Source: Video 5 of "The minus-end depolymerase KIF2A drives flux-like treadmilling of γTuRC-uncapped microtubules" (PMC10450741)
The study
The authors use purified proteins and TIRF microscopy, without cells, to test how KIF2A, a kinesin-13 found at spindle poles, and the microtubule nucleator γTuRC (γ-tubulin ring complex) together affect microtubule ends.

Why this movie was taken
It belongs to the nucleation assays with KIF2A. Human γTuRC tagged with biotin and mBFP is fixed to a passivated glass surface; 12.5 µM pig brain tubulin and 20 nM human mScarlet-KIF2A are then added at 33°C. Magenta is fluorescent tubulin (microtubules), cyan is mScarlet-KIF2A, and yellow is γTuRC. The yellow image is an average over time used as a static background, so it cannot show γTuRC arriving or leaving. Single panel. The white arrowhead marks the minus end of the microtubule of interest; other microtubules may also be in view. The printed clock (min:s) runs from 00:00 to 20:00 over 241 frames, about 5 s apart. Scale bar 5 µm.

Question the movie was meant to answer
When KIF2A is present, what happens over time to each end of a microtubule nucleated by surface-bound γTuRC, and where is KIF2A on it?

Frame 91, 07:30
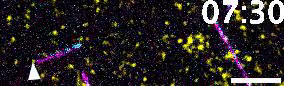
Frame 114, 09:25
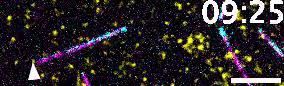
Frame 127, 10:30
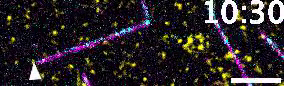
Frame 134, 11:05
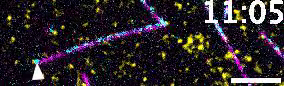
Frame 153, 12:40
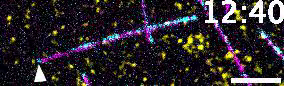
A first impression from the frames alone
Boundary between KIF2A-poor and KIF2A-rich lattice lies near the point where the second collapse was rescued. Frames: the 06:35 to 06:45 collapse stops at about 3.3 µm. At 06:50 KIF2A is only at the new tip; by 08:00 it coats the lattice from about 3.2 µm outward, with the older inner part nearly bare. A boundary around 3 to 4 µm is seen again at 11:05, 14:15 and 15:15, though it lies farther out at 09:05 and 09:40. Tubulin is bright in the KIF2A-poor part, so height in the TIRF field alone does not explain it. Inference: lattice that survived collapse and lattice built after rescue may differ in nucleotide state, defects or protofilament number, and KIF2A may read this. The earlier notes record the pattern but do not link it to the rescue site.

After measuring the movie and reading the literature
KIF2A-poor microtubule base predates the collapses
The part of this microtubule nearest its nucleator carries about two to four times less of the motor KIF2A than the part beyond it, but that border was already there before the first collapse, so collapse and rescue did not create it.

The first reader's link to rescue cannot be tested across many microtubules here, and on the marked one it came out against the claim. The KIF2A-poor base itself is real. With static γTuRC signal subtracted, KIF2A in frames 84-125 is 22 in the inner lattice, 59 just beyond and 91 farther out, while tubulin is similar just inside and outside and background is even.

Timing rules out rescue as its origin. The microtubule collapses at frames 51-55 and 80-82, yet in frames 30-50 the step is already at 3.65 µm, with the outer side higher in 18 of 20 frames. Across the first rescue site the in/out values are 22.7/52.7 before and 18.7/48.0 after, though the second rests on five frames. The border also moves, to about 5 µm. One result leaves room for a partial rescue effect: at 4.2-4.7 µm, at equal age, KIF2A rises from 53 to 72 to 84 over successive regrowths; at 3.6-4.0 µm it falls instead.

A broader comparison is more informative. At equal lattice age, 9 of 12 γTuRC-nucleated microtubules in Video 4 have less KIF2A near the base than farther out; two are flat and one is reversed. Both microtubules without a detected collapse show it. Three of three seed-grown microtubules in Video 2 lack it, and one of them shows no step at a rescue. These are different chambers and a small count, and Fig. 3B has magenta-rich patches on seed-derived lattice by eye.

The cause is untested. Some base lattice starts decorated and loses KIF2A with age, so age contributes. Surface hindrance, or lattice built earlier in the movie binding less, also remain possible. A structural difference inherited from γTuRC is attractive because lattice organisation varies along single microtubules and the related MCAK reads lattice state, but nothing here shows lattice structure. That lattice differences can stop shrinkage is known; whether this border stopped these two collapses cannot be judged from two events.

The source paper displays the pattern: Fig. 4J right appears to be this microtubule, with the inner block visible before the first collapse, and Fig. 4C is similar. The passages read do not discuss it. The decisive test is γTuRC-aligned and rescue-aligned KIF2A profiles from raw data, beside seed-grown controls in the same chamber.

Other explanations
1. Rescue creates the border (first reader): it precedes both rescues; unchanged across rescue 1; no step at one Video 2 rescue. A partial effect is not excluded, since one zone rises 53 to 84 across rescues. About 5% as the cause.
2. Reversed causation, a pre-existing lattice difference both lowers KIF2A and stops shrinkage: the stops (about 3.5 and 4.1-4.3 µm) lie within about 0.5 µm of the step (3.65, 3.85). Two events on one microtubule and a drifting border. About 12%.
3. Lattice age or a tip gradient: contributes, because new lattice is KIF2A-rich and some lattice loses it with age; but matched age still leaves a difference in 9 of 12. About 10% as the main cause.
4. TIRF height: would lower tubulin as well, and worsen distally. Under 5%.
5. Surface hindrance near the tethered base: not excluded; seed-grown lattice (3 of 3 flat) is also tethered, by its seed, which weakens it. About 20%.
6. Lattice assembled earlier in the movie binds less: base lattice is always older in calendar time. late1 (flat) favours it; F20 (first seen frame 85) and late2 disfavour it, and flat seed-grown lattice was also built early. About 15%.
Shares 2, 5 and 6 are possible causes within the best explanation, so they overlap it.

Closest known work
Nearest: PMC10450741 (source; passages and figures opened). Same microtubule and pattern plotted in Fig. 4J and similar ones in 4C. Left as new: the measured zone, its matched-age test and its absence on three seed-grown microtubules; not described in the passages read.
PMC12629592 (opened, passages): paralogue MCAK binds GTPγS more than GDP lattice; same idea of a kinesin-13 reading lattice state; no several-µm base zone, no γTuRC.
PMC3260198 (opened, passages): GMPCPP islands promote rescue; lattice differences can set where shrinkage stops; no KIF2A.
PMC9788831 (opened, passages): seam and protofilament organisation vary along single microtubules, and how far γTuRC's 13-protofilament order persists is left open; possible mechanism only.
PMC10940162 (opened, passages): γTuRC capping depends on protofilament match; no lattice zones.
PMC2761489 and PMC8713758: search abstracts only.

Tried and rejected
- Rescue-aligned test in Video 4: too few frames with the tip far enough past each rescue.
- Position-only profiles in Video 4 (8 of 9 rising) mix position with age and tip distance; replaced by the matched-age test, which gives 9 of 12.
- K40 background in a check was spoiled by printed text; redone in checks. K40's last bins there cross other signal.
- First Video 2 scale-bar detection failed; redone (50 px = 5 µm).
- G20 dropped (path lost the microtubule); late3 too short.
- The collapse detector in a check missed small sawteeth; a check lowered the threshold to 0.4 µm.
- Main movie after about frame 190 dropped (crossing microtubules); right-hand microtubule not used (minus end out of view).

